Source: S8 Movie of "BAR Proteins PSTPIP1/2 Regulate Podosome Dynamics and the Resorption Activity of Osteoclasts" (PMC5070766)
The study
The authors use siRNA knockdown, protein-interaction screens and live imaging in osteoclasts derived from mouse Raw264.7 cells with RANKL. They ask how PSTPIP1/2 and their partners, including tyrosine phosphatases, act on podosomes and sealing zones, the F-actin-rich structures osteoclasts form on bone-like surfaces.

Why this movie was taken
It is the control for two films of osteoclasts depleted of the phosphatases PTPN12 or PTPN22. Cells were on hydroxyapatite-coated (bone-mimicking) discs and infected with adenovirus encoding the mRFP-tagged actin-binding domain of Ezrin, which reports F-actin. Here it is the only channel, in greyscale, brighter meaning more signal. The stated rate is 1 frame per min (26 frames in the file); no clock or scale bar is visible in the two frames seen. The first and last frames differ strongly in view and brightness, so the file may contain more than one field or cell; the paper does not explain this. The exact control treatment is not stated in the caption.

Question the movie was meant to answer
How do the actin-rich sealing zones of control osteoclasts behave over time, in number, size, shape and position?

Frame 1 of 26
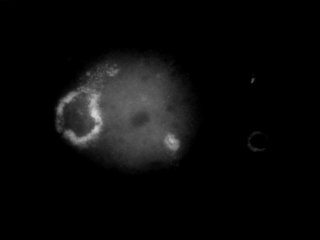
This osteoclast, a giant cell formed by fusion of RANKL-treated macrophage-like precursors, is gripping a bone-like mineral and holds actin structures at several stages of organisation. Its building units are podosomes, short-lived F-actin cores surrounded by integrin adhesions. On mineral they pack into a belt, the sealing zone. In resorbing osteoclasts this belt encloses a ruffled border that secretes acid and proteases onto the matrix. Because podosomes turn over within minutes, the belt can grow, shift or dissolve while the cell stays attached. Phosphatases such as PTPN12 and PTPN22, with the PSTPIP adaptors, may tune that turnover; this control gives the baseline.

Here the Ezrin actin-binding probe marks one large sealing zone beside the thick cell body, with a grainy rim, uneven thickness and a thin or broken stretch on its outer side, so it is probably being remodelled. Loose puncta and a small cluster trail from it, and a compact actin patch sits at the opposite side of the body; either could be an assembling or a collapsing zone. Dim signal is clipped to black, so a thin lamella could extend unseen around the body. The faint small ring and bright speck farther out may lie in such a lamella or belong to a neighbour, and the true cell edge cannot be placed. The hazy body is probably unbound or out-of-focus probe in thick cytoplasm, its dark spot perhaps a nucleus or vacuole. One frame cannot show whether the mineral is being resorbed.

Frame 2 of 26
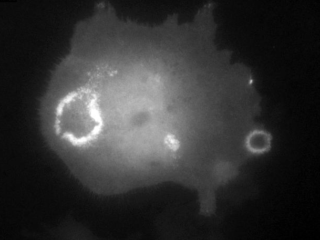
The osteoclast keeps its large sealing zone in place over this minute while the loose podosomes beside it already disappear. The belt holds its position, outline and actin signal, including the thin outer stretch and the notch on its inner side, and the compact patch persists. The loose puncta and their small cluster lose over a third of their signal, as expected if unbundled podosomes are shorter-lived than the belt. A very faint patch is perhaps beginning to gather on the far side of the cell body.

The brightening is abrupt and adds nearly the same amount at every intensity, so it reflects a changed black level rather than actin assembly or spreading. It reveals the thin lamella: the large belt and puncta lie inside the cell, and the margin runs in concave curves between broad projections with actin-rich tips, suggesting a cell under tension between anchored points. The bright speck now proves to be an actin-rich point on the margin. The small ring, whose apparent gap has closed with the raised level, abuts this margin, so it is probably this cell's own second sealing zone rather than a neighbour's.

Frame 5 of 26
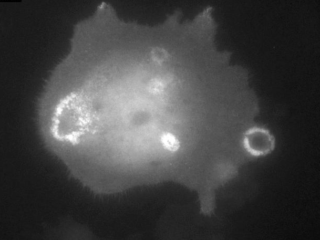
The osteoclast is dismantling one sealing zone while building others, with its outline almost unchanged. The large belt fails on the side facing the cell centre: within about two minutes its thick, dense wall loosens into separate puncta, some inside the former ring, and then dims. The belt loses some 40% of its actin signal in three minutes, and the loose podosomes beside it fade out. The outer arc survives, its thin stretch filling in and shifting slightly outward, so that stretch was not the weak point I had suspected.

Meanwhile the compact patch brightens by about half around the narrow dark slit it has had from the start, so it is gaining actin. A second cluster condenses on the far side of the cell body, a faint third ring appears in the last minute, and the small marginal ring widens all round. The cell margin moves outward with that ring, which ties the ring to this cell. Rising background cannot explain these shape changes. Such widening probably comes from podosomes forming at the outer rim as inner ones dissolve, as recorded in other osteoclasts [PMC3230604]. Actin released by the old belt may feed the new ones, but the probe cannot trace that.

The edge also adjusts locally: lamella beside the old belt creeps outward, while a lobe on the other side loses its actin-rich point and draws back slightly.

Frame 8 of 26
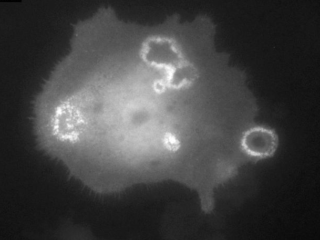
The osteoclast is now moving its sealing-zone activity to a new site, where rings nucleate and expand within minutes. The faint ring of my last note grows about two and a half times in diameter in three minutes, its wall brightening as its interior clears. Beside it, scattered puncta organise into another ring, brightest on its cell-facing side where it meets the first; its outer wall is still weak. The condensed cluster opens into a small ring but hardly grows. All three now touch, though their interiors do not clearly join. Ring growth probably reflects podosome assembly outside and loss inside, and contact may precede fusion into one larger zone.

The old belt keeps failing: its outer arc, which I said survived, now shortens and breaks into puncta while others speckle its interior. The compact patch keeps its narrow slit but dims by about a fifth and turns ragged, so it is not developing into a ring yet. The marginal ring widens more slowly and still carries the margin outward with it, so local conditions probably set each zone's fate. Two projections lose their actin-rich tips and shorten, suggesting weakened protrusion or anchorage there.

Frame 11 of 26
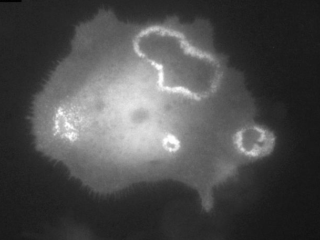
The osteoclast has fused its neighbouring rings into one large sealing zone. Within a minute the wall shared by the two larger rings vanishes and their interiors join, while the continuous outer belt persists. This fits podosomes assembling ahead of a ring and dissolving behind it: where two fronts meet, neither has fresh territory to recruit into, so the shared wall probably dies out. The small ring fills in, then disappears into the belt. The merged zone keeps expanding, mainly toward the cell margin, where its farthest wall is faint and loosely packed, probably newly assembled. The wall facing the cell centre stays bright and almost fixed, so growth is polarised.

The compact patch opens from a slit into a small ring with a clear round centre while its footprint grows by about a fifth, so it can organise as the other rings did but barely expands. In the marginal ring, podosomes fill inward from the outer side while the cell-facing wall shifts toward the cell body, so it is reorganising rather than simply expanding. The old belt disperses further.

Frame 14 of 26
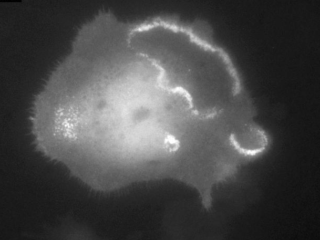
The osteoclast drives its fused sealing zone outward until the belt reaches the cell margin, then the belt breaks open. For two minutes the belt expands almost intact, apart from a narrow gap in its cell-facing wall; it advances much farther than the margin, so podosomes are probably being rebuilt farther out within existing lamella. The far wall I called newly assembled brightens along the margin, supporting that reading. In the last minute, its stretch facing the marginal ring vanishes, and podosomes thin out around the earlier gap at the opposite end. Where the outer arc meets the margin, the edge begins to move outward.

The marginal ring relocates toward the cell body. The podosomes that filled its outer half sharpen within a minute into a new wall, while the original outer wall fades outside them and the margin there draws back. Its cell-facing wall edges inward too, so the ring shifts and narrows. It then loses the wall facing the large zone. The two openings face each other across a gap, so fusion may follow. Mutual depletion of podosome components could explain the paired losses, but independent collapse remains possible. An open belt probably seals poorly, though resorption is not reported here.

The compact patch grows lopsided and shrinks slightly, and the old belt loosens into separate podosomes.

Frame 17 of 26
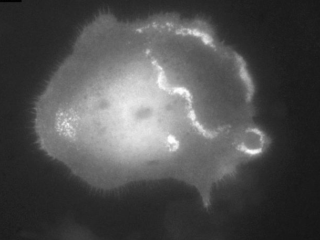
The osteoclast's large sealing zone is coming apart into separate arcs, while its cell-facing wall now travels too. Where the outer arc presses closest, the margin bulges by about 5% of the cell's width in three minutes, so actin and edge advance together. The arc then splits at the indentation between two lobes and thins into puncta at its far end. Lack of lamella to recruit into is one possible reason, but it is a weak one: on patterned substrates, belts stalled at an adhesive edge rarely break [PMC3230604]. Weakened adhesion or uneven pull between the lobes is also possible.

The inner wall stays nearly fixed along its middle, loses its upper end, and steadily extends and shifts its lower end past its old tip into free lamella. Podosome assembly therefore still favours unoccupied territory.

The marginal ring does not fuse with the large zone, as I had suggested it might. Its outer side refills with podosomes, a new wall forms facing the large zone, and its cell-facing wall scatters, leaving a smaller, nearly closed ring at the projection's tip. The compact patch shrinks around a narrowing centre, and the old belt fades slightly.

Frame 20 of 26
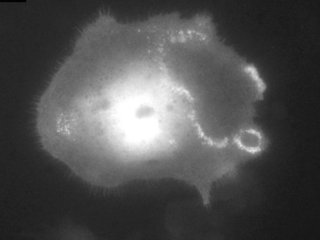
The osteoclast is losing most of its large sealing zone, while podosome assembly persists at a few advancing spots. The upper inner wall breaks into puncta that fade, and the outer arc nearest it loosens until only blurred spots and single podosomes remain. The arc pressed against the margin instead thickens and shortens, and the membrane there moves outward by about another 5% of the cell's width. An arc that lasts longest right at the edge argues against lack of lamella as the reason the belt fails: probably, where actin stays dense, it can help push the edge forward.

The inner wall's lower tip keeps advancing, nearly reaching the marginal ring without merging. That ring closes within about a minute and stays closed, so the cell still repairs small belts as the large one fails. The compact patch almost vanishes. It had lasted about 18 minutes without expanding, so longevity and growth are separate properties of these assemblies. The old belt thins further.

The cell body begins to brighten sharply, after most of the belt is already failing, while the lamella hardly changes, so global exposure alone is unlikely. Cytoplasm is perhaps thickening there as the belt's grip weakens, or freed probe is collecting.

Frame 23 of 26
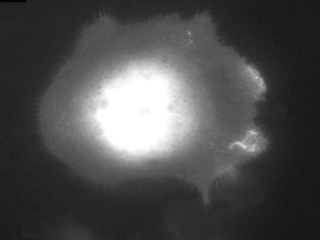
The osteoclast is now dismantling nearly all its podosome belts within minutes, with little change in outline, so loss of sealing zones does not require detachment here. The inner wall's upper and middle stretches vanish in the first minute, while its advancing tip joins the marginal ring. The ring's side facing the former large zone opens in that same minute. As in the earlier fusion, podosomes may die out where two fronts meet, but the general collapse could also account for the loss. No larger zone follows: the connecting strand shortens toward the ring, which shrinks into a ragged tangle, so the repair I described was short-lived.

The arc at the margin persists but loosens into a grainy patch without pushing the edge farther. The remaining podosomes elsewhere, including those of the old belt, fade to a few points.

The cell body brightens until it saturates and its glow widens over the former belt interior, while the lamella dims by about a sixth and the margin on the old belt's side draws back slightly. Cytoplasm is probably drawing inward and thickening as belt anchorage fails; probe freed from podosomes may contribute, but this channel cannot separate the two.

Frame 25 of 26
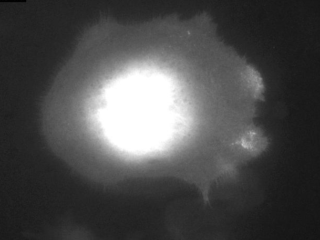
The osteoclast is taking apart its last podosome assemblies without starting visible replacements, so disassembly now outpaces assembly across the cell. The strand entering the marginal tangle breaks up and shortens over both minutes, while the tangle loses its bright walls and becomes a small, uneven cluster. The arc at the margin fades into diffuse grains, and the membrane bulge there pulls back slightly, consistent with dense actin having helped hold or push that edge. Slight defocus may soften the grains, but it cannot explain the strand's loss. The old belt's last puncta all but disappear.

The opposite margin also withdraws, at a similar small rate in both minutes and continuing its slow retreat, yet the cell stays broadly spread, so adhesions other than belts probably hold it.

The former belt interior brightens until it matches or exceeds the nearby lamella, while the glowing body hides its dark spots. This region was about as dim before the belt crossed it, so the cell is probably not just refilling a space the belt had thinned. The swelling cell body, its out-of-focus glow or freed probe is more likely adding signal there, and my idea of cytoplasm simply drawing inward is incomplete.

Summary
The osteoclast builds sealing zones from podosomes, actin-rich adhesions that it keeps assembling and dismantling. A belt can therefore travel while the cell stays spread. At 0–1 min the cell holds one large belt, a small marginal ring and a compact patch. By 4 min the large belt is breaking into puncta while new rings form elsewhere. These touch by 7 min and share one interior by 8 min, when their common wall disappears. The fused belt expands to the cell margin, opens a narrow gap at 11 min and a wide one at 13 min, then splits into arcs. Its cell-facing wall, at first nearly fixed, extends at its lower tip until it joins the marginal ring at 20 min. No larger zone follows, and by 24 min only two loose actin patches and a few puncta remain. Actin signal in podosome structures peaks at 12–13 min and falls by roughly three quarters by 24 min. Podosome gain at leading rims with loss behind probably drives the travel, as in other osteoclasts [PMC3230604], although single podosomes were not tracked here. The late decline is a net shift toward disassembly, whose cause is unknown.

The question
The movie answers partly: it shows the dynamics clearly, but in one cell. Control sealing zones are highly dynamic here. In number, one large belt and one small ring give way to several rings (frames 5–8), which fuse into one zone (frame 9), fragment (frames 14–20) and leave no closed belt (frame 25). In size and shape, small rings become a wide, irregular belt, which opens into arcs. In position, activity moves from one side of the cell to the other mainly by new assembly and expansion, with little whole-cell movement; the marginal ring also shifts toward the cell body by building a new wall inside its old one. The outline stays recognisable and the stage is steady, so frames 1–25 are one field; frame 1 has a different black level and frame 26 is blank. The paper's three other control films also show rings forming, fusing and breaking, but all keep several zones to the end and none shows the whole-cell loss or saturating cell body seen here, so the final collapse should not be taken as typical control behaviour. Typical lifetimes, resorption and the PTPN12 or PTPN22 effects cannot be judged.

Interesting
1. Belts lose the walls that meet. The shared wall vanishes at frame 9, facing walls open by frame 14, and the marginal ring opens as the strand reaches it at frame 21. Fronts may deplete a common podosome component or exchange an inhibitory signal; the last two losses also coincide with general breakdown. Confidence is high for the fusion, moderate to low for the wider pattern, low for the cause. Tracking podosomes and photobleaching actin and integrin probes at contacts would test this.

2. The cell body brightens strongly from frame 19, several minutes after the belt starts to fragment, while the lamella dims. Belt loss thus begins first, so thickening or freed probe may be a consequence rather than the trigger; light damage could cause both. The former belt interior also brightens after frame 22, but it had been about as dim before the belt arrived, so refilling of a thinned region is not shown. Confidence is high for the order, low for the cause. A volume dye, three-dimensional imaging and lower light doses would separate these.

3. The margin bulges beside a dense arc by about a tenth of the cell's width (frames 13–21), stops as the arc loosens and pulls back slightly as it fades (frame 25). Podosome actin may push or anchor the edge. Confidence is moderate for the association, low for the cause. Local Arp2/3 inhibition with membrane and adhesion markers would test it.

